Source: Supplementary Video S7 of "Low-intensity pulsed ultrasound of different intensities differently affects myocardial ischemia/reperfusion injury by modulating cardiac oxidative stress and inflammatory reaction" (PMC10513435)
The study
The authors apply LIPUS at 0.1, 0.5 or 2.5 W/cm2, or sham irradiation, to rats and to cultured human pluripotent stem cell-derived cardiomyocytes (hPSC-CMs), with or without ischemia/reperfusion, and measure injury, cell death, inflammation and oxidative stress.

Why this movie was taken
It is one of eight movies, one per culture group, in which contractile movement is used as a visible readout of cell viability. This group had simulated ischemia/reperfusion (3 h in low-glucose serum-free medium at 1-2% O2, then regular medium in normal oxygen), followed by LIPUS at 0.5 W/cm2 (1.0 MHz, 20% duty cycle, 20 min on days 1, 3 and 5) applied through the base of the culture plate. Single panel, transmitted light, greyscale, no fluorescent marker. Scale bar 100 µm. The day of filming, frame interval and playback speed are not stated, and no clock is printed.

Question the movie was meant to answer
What movement, if any, do the cells show in this treatment group, and how is it distributed over the field and over time?

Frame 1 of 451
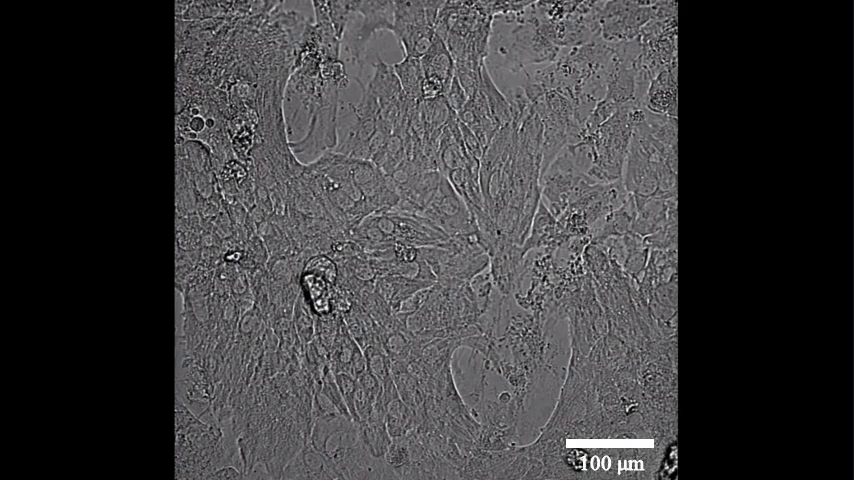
These human stem cell-derived cardiomyocytes form a sheet that can beat without a nerve supply. In such cultures generally, spontaneous depolarisation opens calcium channels, calcium release from the sarcoplasmic reticulum drives sarcomere shortening, and gap junctions pass the impulse on while adherens junctions and desmosomes transmit the pull. Each beat therefore needs intact membranes, calcium cycling and ATP. Ischemia starves the ATP supply, and reoxygenation adds oxidative stress and calcium overload, which can silence or kill cells. This culture went through both and then received ultrasound at 0.5 W/cm2, so any movement will show which regions still contract and whether they do so together.

Here the cells remain largely attached and spread, with oval nuclei and elongated, roughly aligned bodies converging into narrow bridges near the centre. Smooth, concave borders around the cell-poor gaps suggest that the sheet is under tension, as adherent tissue pulls between its anchor points. Dark granular clusters and refractile rounded bodies on the sheet are probably dead or dying cells and debris, and the small spheres at its left edge may be blebs or vacuoles. Injury is thus patchy, though its cause cannot be read from this group alone. One still cannot show beating, and attachment does not prove contractility.

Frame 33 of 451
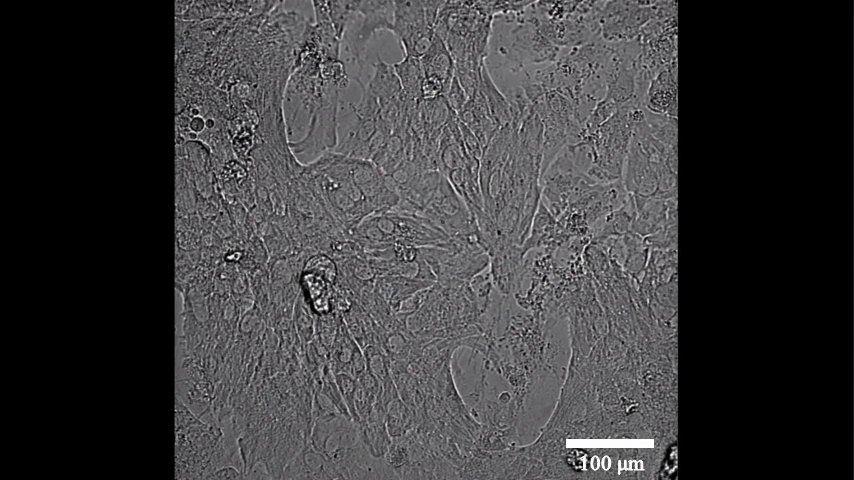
Much of this sheet still contracts. It shortens and relaxes once in the sampled interval, a twitch-like cycle that starts at frame 27. The refractile cluster left of centre changes shape and swings about 5 µm toward the small bright body to its left, which moves about 4 µm toward it, and the lower rim of the upper cell-poor gap shifts slightly toward both. The dense tissue beside that gap, beyond the granular clumps, moves even more, about 5.5 µm. The fan of elongated cells beyond the central bridges moves about 2 µm in the same beat. By frame 33 all are back. The cell-poor gaps and the upper far side of the sheet do not move, which argues against stage drift or a focus change.

The cluster is probably dead or dying material tilted passively by living cardiomyocytes beneath it, so its motion says nothing about its own viability. Calcium-triggered sarcomere shortening followed by calcium reuptake would explain the quick return, and implies that the contracting cells retain excitability and ATP. Some of the moving tissue may only be pulled through its junctions. One cycle gives neither rhythm nor a benefit of ultrasound.

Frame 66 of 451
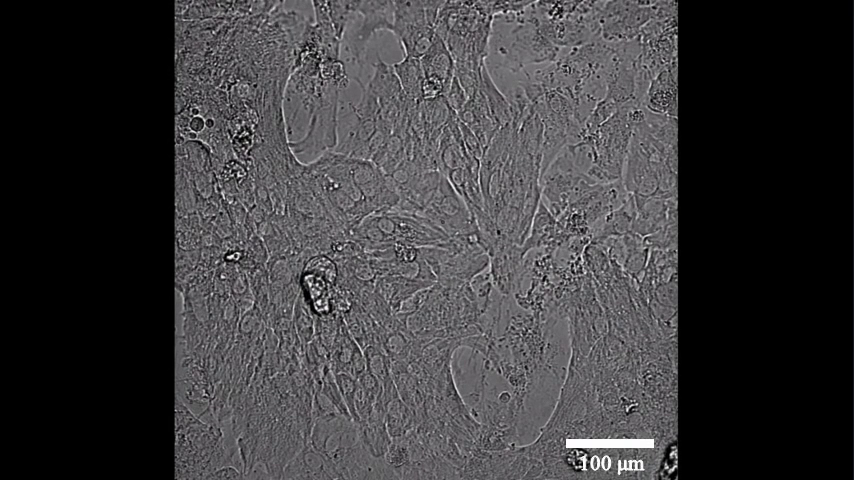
The sheet stays at rest through this interval, in what looks like the relaxed phase between beats. The refractile cluster, the small bright body beside it, the rim of the upper cell-poor gap and the narrow bridges near the centre hold the positions they had after the first twitch. A twitch short enough to fall between the sampled moments could have been missed.

The steady resting shape shows that the earlier shortening was fully reversed and that the tissue is not creeping into contracture, the sustained shortening expected if calcium stayed high or ATP ran out. The cells have therefore probably returned calcium to its stores and are waiting for the next spontaneous depolarisation. This pause fits slow or intermittent pacing, but stillness cannot separate resting cardiomyocytes from silenced, dead or non-muscle cells. Only another contraction would show whether the first was part of a rhythm.

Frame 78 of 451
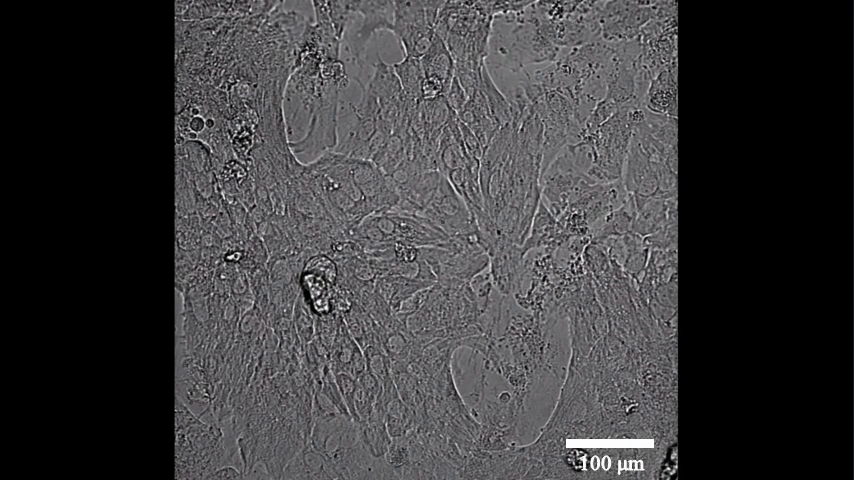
The sheet contracts a second time, so the pause was diastole-like rest and not silencing. The movement rises fast: at frame 67 the refractile cluster and the small bright body are already smeared by their own motion. By frame 70 the cluster has swung about 5 µm and its lower lobes look spread, and the body and the rim of the upper gap have moved toward each other. The tissue holds that shape to about frame 74, then relaxes to its resting position by frame 78.

The quick rise followed by a hold and release fits a calcium-triggered twitch, with calcium release and cross-bridge cycling, then calcium reuptake, mainly by SERCA in cardiomyocytes generally. The same structures move the same way as in the first beat, so the same cells probably fire again, 40 frames later. Beyond the central bridges the fan of elongated cells takes part too, moving about 1.5 µm within two frames of the body and returning slightly sooner, so the impulse probably reaches that side. The granular patch between them and the upper far side of the sheet stay still. Two beats hint at a rhythm but do not establish one.

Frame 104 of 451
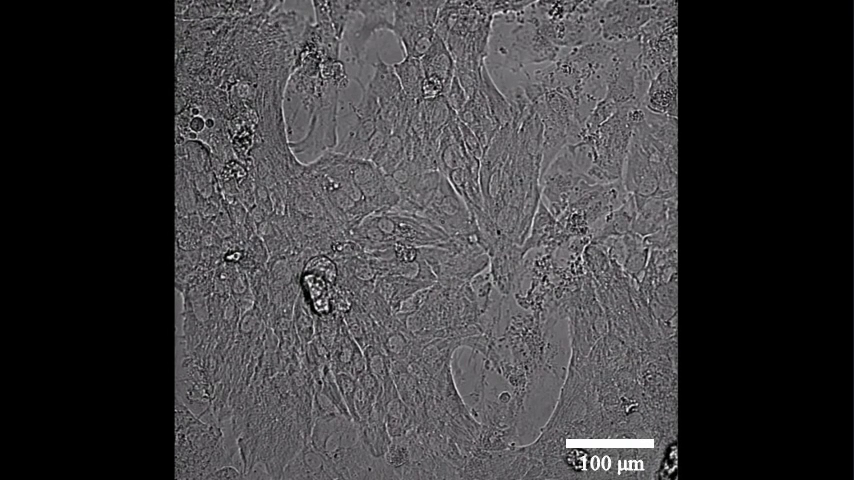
The sheet rests again after its second twitch. The rim of the upper cell-poor gap, the small bright body and the refractile cluster keep their relaxed positions from frame 78 through frame 104. The second twitch lasted roughly ten frames, so a similar beat would probably have shown here, and this looks like a true pause. Tissue length has again returned to the same baseline, which argues against residual tension building up from beat to beat.

During the pause, the pacemaking cells are probably drifting slowly back toward threshold while calcium stays low in the cytosol. The cell sheet itself is quiet everywhere, including the fan beyond the central bridges, so there is no sign of a second, independently beating group. Only a dark refractile body at the far lower edge of the field rocks briefly, and irregularly, near frames 82 and 97, as a loosely attached clump might. The first two beats were about 40 frames apart. If one regular pacemaker drives the tissue, the next should come shortly after this frame; a much longer wait would point to irregular firing.

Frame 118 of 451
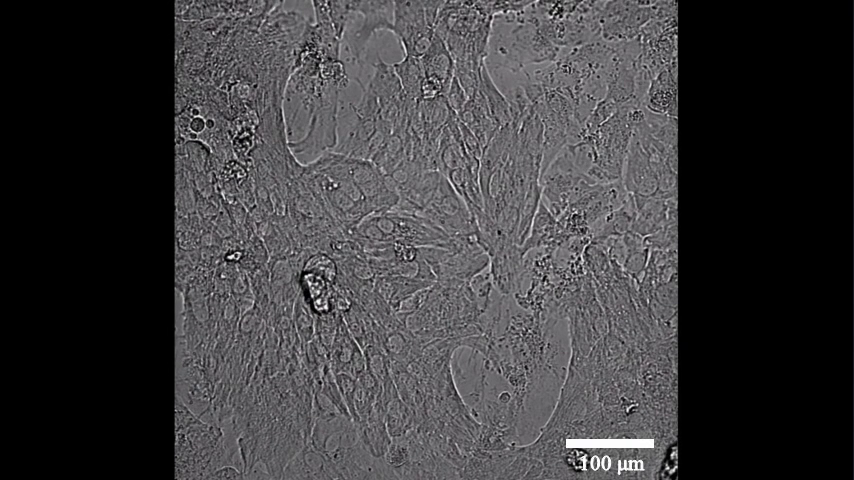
The same tissue fires a third time, close to when a regular pacemaker would predict. The sheet is still at rest at frame 106 and already shortened at 108. It holds that shape until about frame 116 and is almost relaxed by frame 118. Onsets at frames 27, 67 and 108 give intervals of 40 and 41 frames, so spontaneous depolarisation now looks rhythmic. Repeating the fast rise, hold and release suggests that calcium stores refill between beats.

The small bright body moves 4 to 5 µm toward the refractile cluster, the cluster moves about 5 µm toward the body, and the rim of the upper gap shifts 1 to 2 µm toward both. Pull thus converges on the tissue between these three, where cardiomyocytes probably shorten together. Two other areas move in the same frames: the dense tissue beside the upper gap, by about 6 µm, and the fan of elongated cells beyond the central bridges, by about 1.4 µm. The fan moves away from the bridges and toward tissue at the far edge, which pull from the near side would not produce, so those cells probably shorten themselves.

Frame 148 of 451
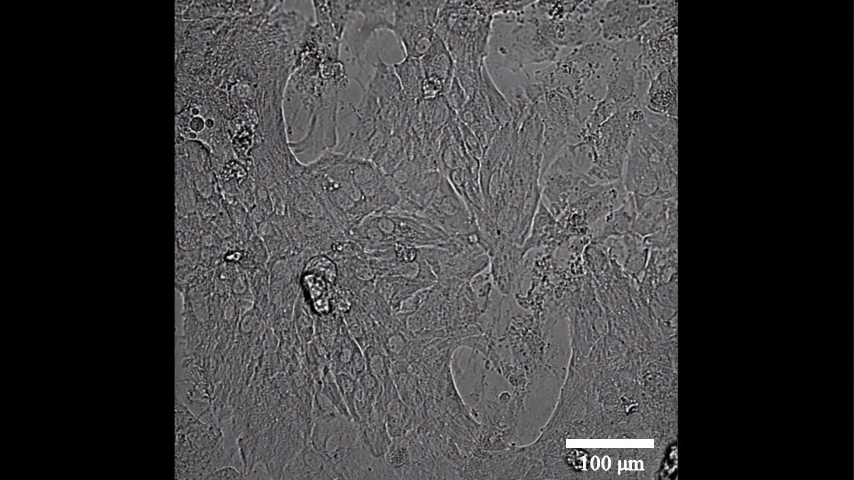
The sheet completes its third relaxation and then rests. At frame 118 the refractile cluster and the small bright body are within about half a micrometre of their resting places, and from about frame 120 the tissue holds still through frame 148. This fits cross-bridges letting go as cytosolic calcium is cleared, with elastic recoil returning the tissue to its resting length. A small round body beside the cluster's upper lobe sharpens at frame 123, but the whole picture sharpens in that frame, so this is video compression and not late relaxation.

The rim of the upper gap, the small bright body and the cluster keep their relaxed positions, so three beats have left no visible residual shortening. With an interval of about 40 frames, the next onset was due around frames 146 to 149. Its absence at frame 148 does not yet break the rhythm. The fan beyond the central bridges rests over the same frames, so no second pacemaker shows itself during this pause.

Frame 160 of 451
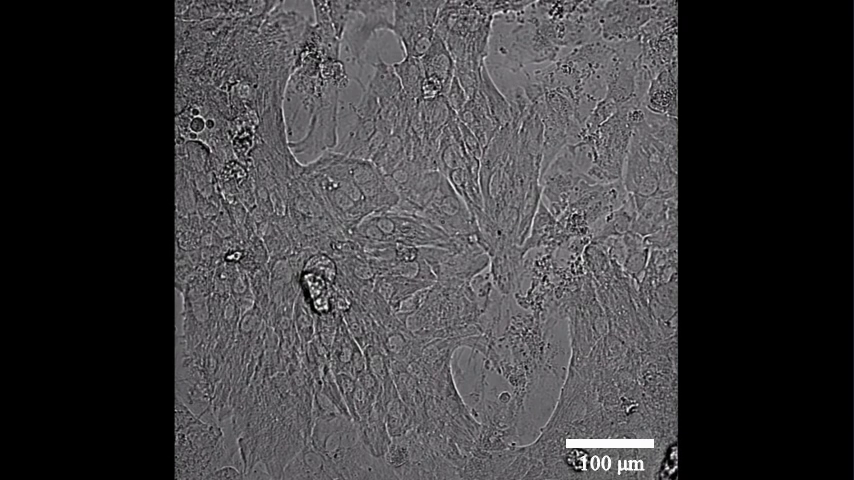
The same tissue fires a fourth time, so the rhythm persists with a small delay. The sheet is at rest at frame 148, and the cluster and small bright body are smeared by fast movement from frame 151. They are shortened at frames 154 and 158, then almost back at rest by frame 160. Onset at frame 151 puts this beat 43 frames after the third, against 40 to 41 before. Several frames in the beat repeat the same image, so slight beat-to-beat variation cannot be told from uneven frame timing.

The small bright body moves about 4 µm toward the cluster, which shifts about 5 µm back toward it as its lower lobes spread. The gap's lower rim and the granular clumps above the body also shift slightly inward, so cardiomyocytes there probably contract together while neighbours are drawn in through junctions. Beyond the central bridges the fan of elongated cells twitches in step but by only about 0.8 µm. Its movement is brief, and the repeated images may have hidden its peak. The similar cluster excursion and duration argue against early fatigue.

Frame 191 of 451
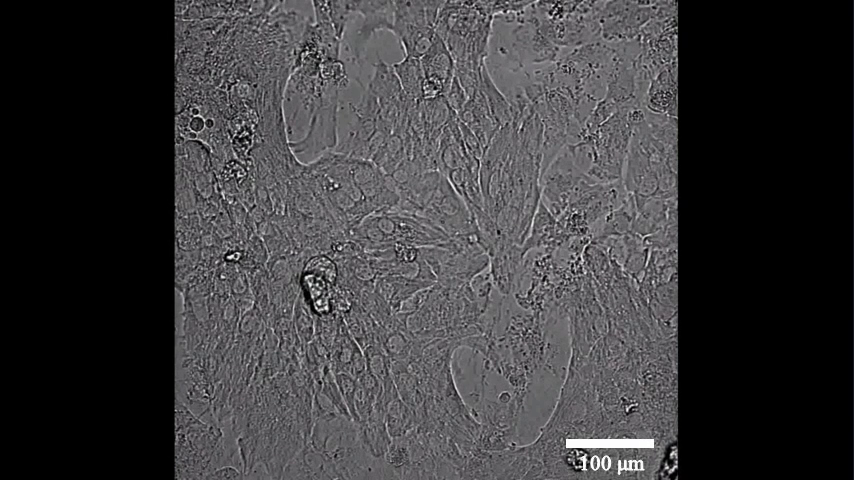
The sheet lets go of the last of its fourth twitch and then rests. At frame 160 the cluster and the small bright body lie within a fraction of a micrometre of their resting places, and nothing in the cell sheet moves visibly from about frame 163 to frame 191, on either side of the central bridges. Small details sharpen a few frames after the tissue has stopped, at the same moment across the whole field, so that change comes from video compression and not from slow relaxation of one part of the sheet.

The gap rim, small bright body and cluster are back at their usual resting positions, so the fourth beat leaves no visible residual shortening either. Calcium is probably low again while the pacemaking cells drift toward threshold. With the fourth onset at frame 151 and intervals of about 40 to 43 frames, the next beat is due around frames 191 to 194. Rest at frame 191 is therefore still compatible with the rhythm, and no extra beat has interrupted this pause.

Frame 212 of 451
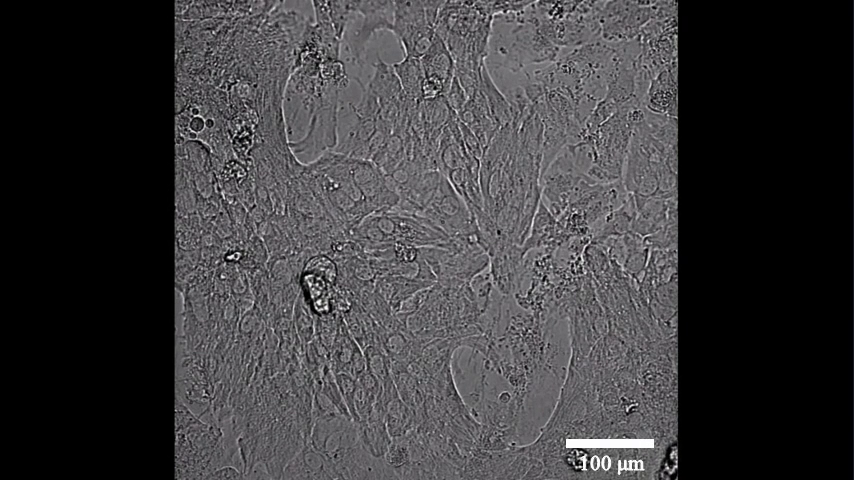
The same tissue fires a fifth time, on schedule, so the pacemaker still holds its rhythm. The sheet is at rest at frame 191 and shortening from frame 193, 42 frames after the fourth onset, which argues against progressive slowing. The small bright body again moves about 4 µm toward the refractile cluster, whose lower lobes spread as before, suggesting that similar calcium release reaches the same cardiomyocytes. Beyond the central bridges the fan of elongated cells moves about 2 µm in the same beat, one of its clearest twitches so far.

At frame 198 the bright body has gone two thirds of the way back, while the cluster and the small round body beside it are still well displaced. The movie then repeats that image until frame 201, and all are essentially back by about 203. The twitch therefore lasts about ten frames, like the second to fourth, with no sign of faster relaxation. The sheet then rests at its usual length to frame 212.

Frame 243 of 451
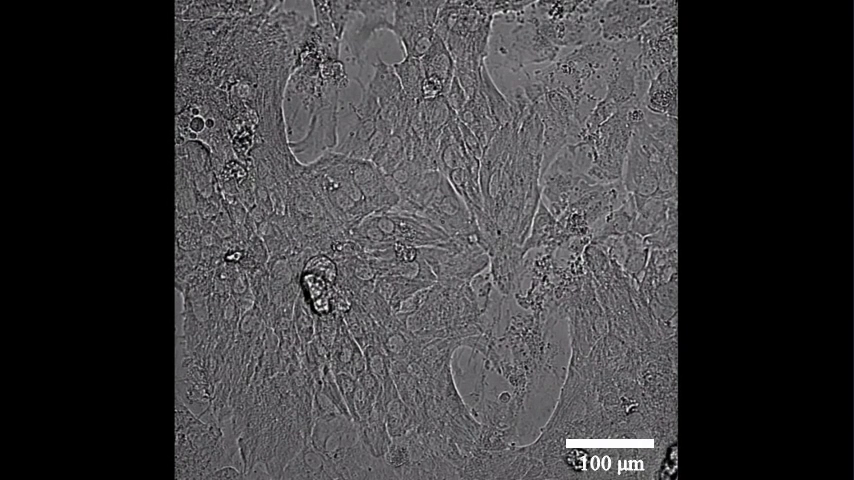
The pacemaker fires a sixth time after another full rest, so the rhythm holds. The tissue keeps its relaxed length from frame 212 to 233, begins to move at frame 234, is shortened at frame 238, and is back at rest by frame 243. Onset falls about 41 frames after the fifth, within the earlier range, with no clear drift in rate.

The small bright body again moves about 4 µm toward the refractile cluster, whose lower lobes spread as before. That repeatability suggests the same cardiomyocytes are recruited with similar calcium release and cross-bridge force, and that their ATP supply keeps up at this rate. The whole twitch lasts about nine frames, close to the earlier ones. Beyond the central bridges the fan of elongated cells moves about 1.5 µm, and tissue at the far edge moves back toward it by about 3 µm. This opposed movement supports local shortening there, driven in step with the near side.

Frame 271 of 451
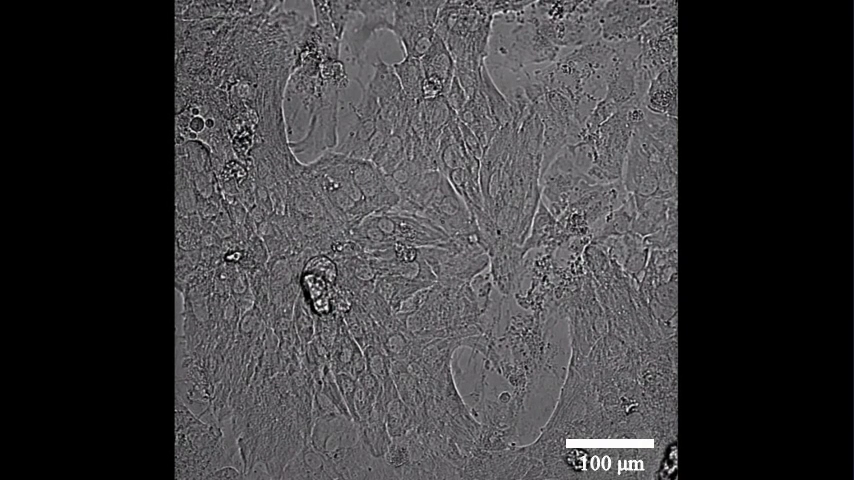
The sheet rests through this whole interval, its pacemaker between beats. The refractile cluster, the small bright body and the rim of the upper cell-poor gap hold their relaxed positions from frame 243 to 271. The earlier twitches lasted about six to eleven frames, so a similar beat would have shown, and no extra beat interrupts the pause.

With the sixth onset at frame 234 and intervals of about 40 to 43 frames, the next is due around frames 274 to 277, so this silence is what a regular pacemaker predicts. The tissue has returned to the same length after six beats, which suggests that calcium is still cleared well enough to prevent residual shortening from accumulating. The fan of elongated cells beyond the central bridges, which moved in every beat so far, rests here too. Both sides are thus active together and silent together, as expected if one pacemaker drives them through coupled cells.

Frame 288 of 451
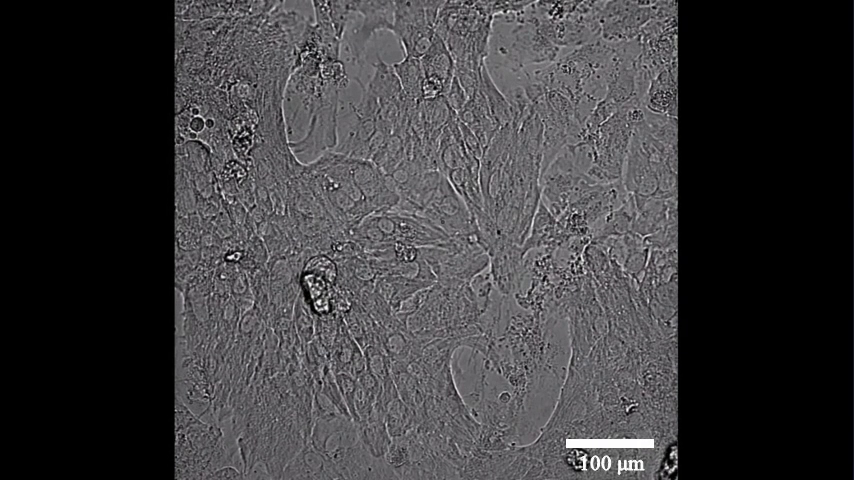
The pacemaker fires a seventh time, and the same tissue contracts. The refractile cluster and small bright body are smeared by fast movement from frame 273, and the cluster's lower lobes are spread at frames 277 and 279. They ease at 282, are nearly back at 285 and rest by 288. Two cycles have taken 80 frames since the fifth onset, so the mean interval is still close to 40, with no sign of slowing.

Shortening is complete within a few frames, whereas release is more gradual, as expected if calcium is released abruptly and cleared more slowly. This twitch spans about twelve frames, but the movie repeats its first, half-shortened image for four frames, so it need not be longer than the others. The bright body again moves 4 to 5 µm toward the cluster, suggesting preserved force. Beyond the central bridges the fan of elongated cells moves about 1.3 µm in step. In similar monolayers on rigid plastic or glass, neighbouring areas contract with different time courses although their action potentials are identical (PMC9299844), so the fan's smaller movement does not by itself mean poor conduction.

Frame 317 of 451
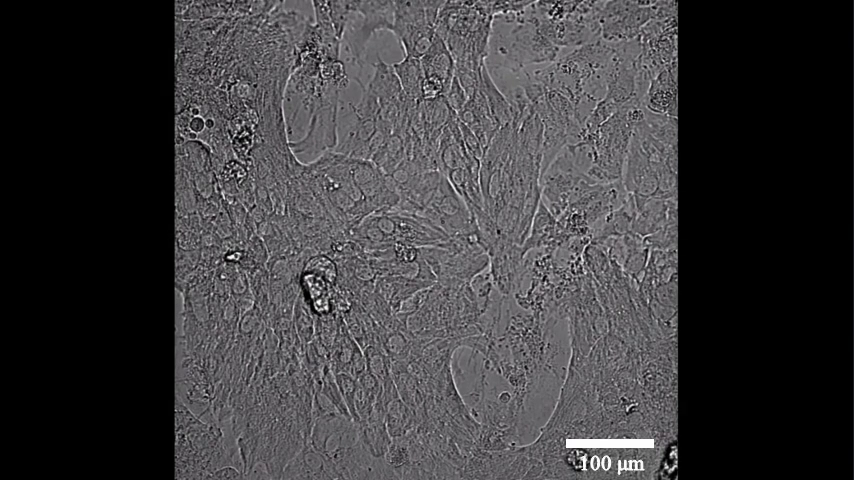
The sheet stays relaxed through this interval, its pacemaker still between the seventh and eighth beats. The refractile cluster, the small bright body and the rim of the upper cell-poor gap hold their resting positions from frame 288 to 317. The earlier twitches lasted about six to twelve frames, long enough that a similar beat would have shown, so no extra beat interrupts the pause.

With the seventh onset at frame 273 and intervals of about 39 to 43 frames, the eighth was due around frames 312 to 316. Its absence at 317 makes it slightly late. This could be ordinary cycle-to-cycle variation in how fast the pacemaking cells reach threshold, and one late beat would not mean that pacing is failing. The resting length is again unchanged, so there is still no sign of contracture. The fan beyond the central bridges waits too and does not fire on its own during the delay, which again suggests that it follows the same pacemaker.

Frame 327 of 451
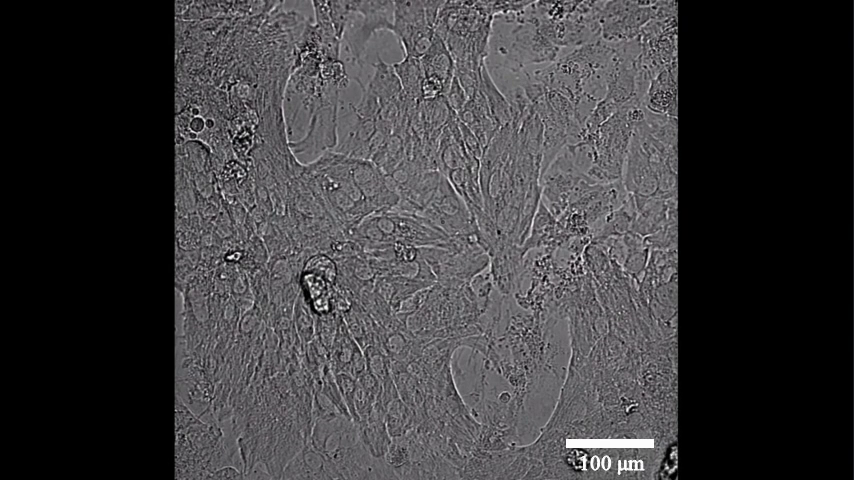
The pacemaker fires an eighth time, so the late beat was a small delay, not a failure. The tissue is relaxed at frame 317 and already shortened at 318, giving an interval of 45 frames after the seventh onset. Eight onsets over about 290 frames still average 41 to 42 frames apart, so this modest variation probably reflects how quickly the pacemaking cells drift to threshold, though uneven frame timing may add to it.

The small bright body moves about 4 µm toward the refractile cluster, whose lower lobes spread, and the gap's lower rim shifts slightly. The shape persists at 322, the cluster eases at 324 and both structures are nearly back by 325 to 327. The twitch lasts about nine frames, so after a longer pause it is neither visibly stronger nor longer. Beyond the central bridges the fan of elongated cells moves about 1 µm and starts in the same frame, so the delay was shared by both sides. That is what one common pacemaker would produce.

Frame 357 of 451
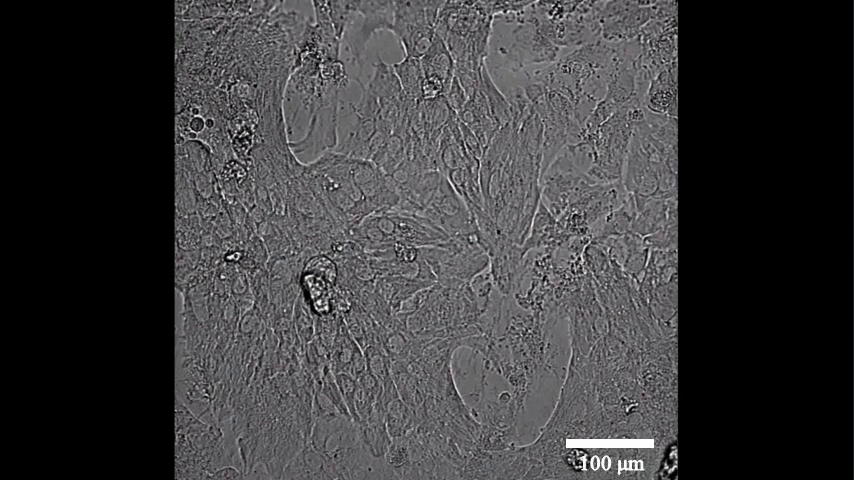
The sheet rests through this interval, with its pacemaker between the eighth and ninth beats. The refractile cluster, the small bright body and the rim of the upper cell-poor gap keep their relaxed positions from frame 327 to 357. Samples five frames apart would probably have caught a twitch lasting six to twelve frames, so an extra beat is unlikely.

The eighth onset fell near frame 318, and intervals have run from about 40 to 46 frames, so the next beat is due around frames 357 to 364. Stillness at 357 therefore fits the rhythm and does not suggest silencing. The pacemaking cells are probably still drifting toward threshold, with calcium held low elsewhere in the beating region.

Resting length is again unchanged after eight beats, so there is still no sign of contracture. Tissue beyond the central bridges also stays still, with no visible second pacemaker.

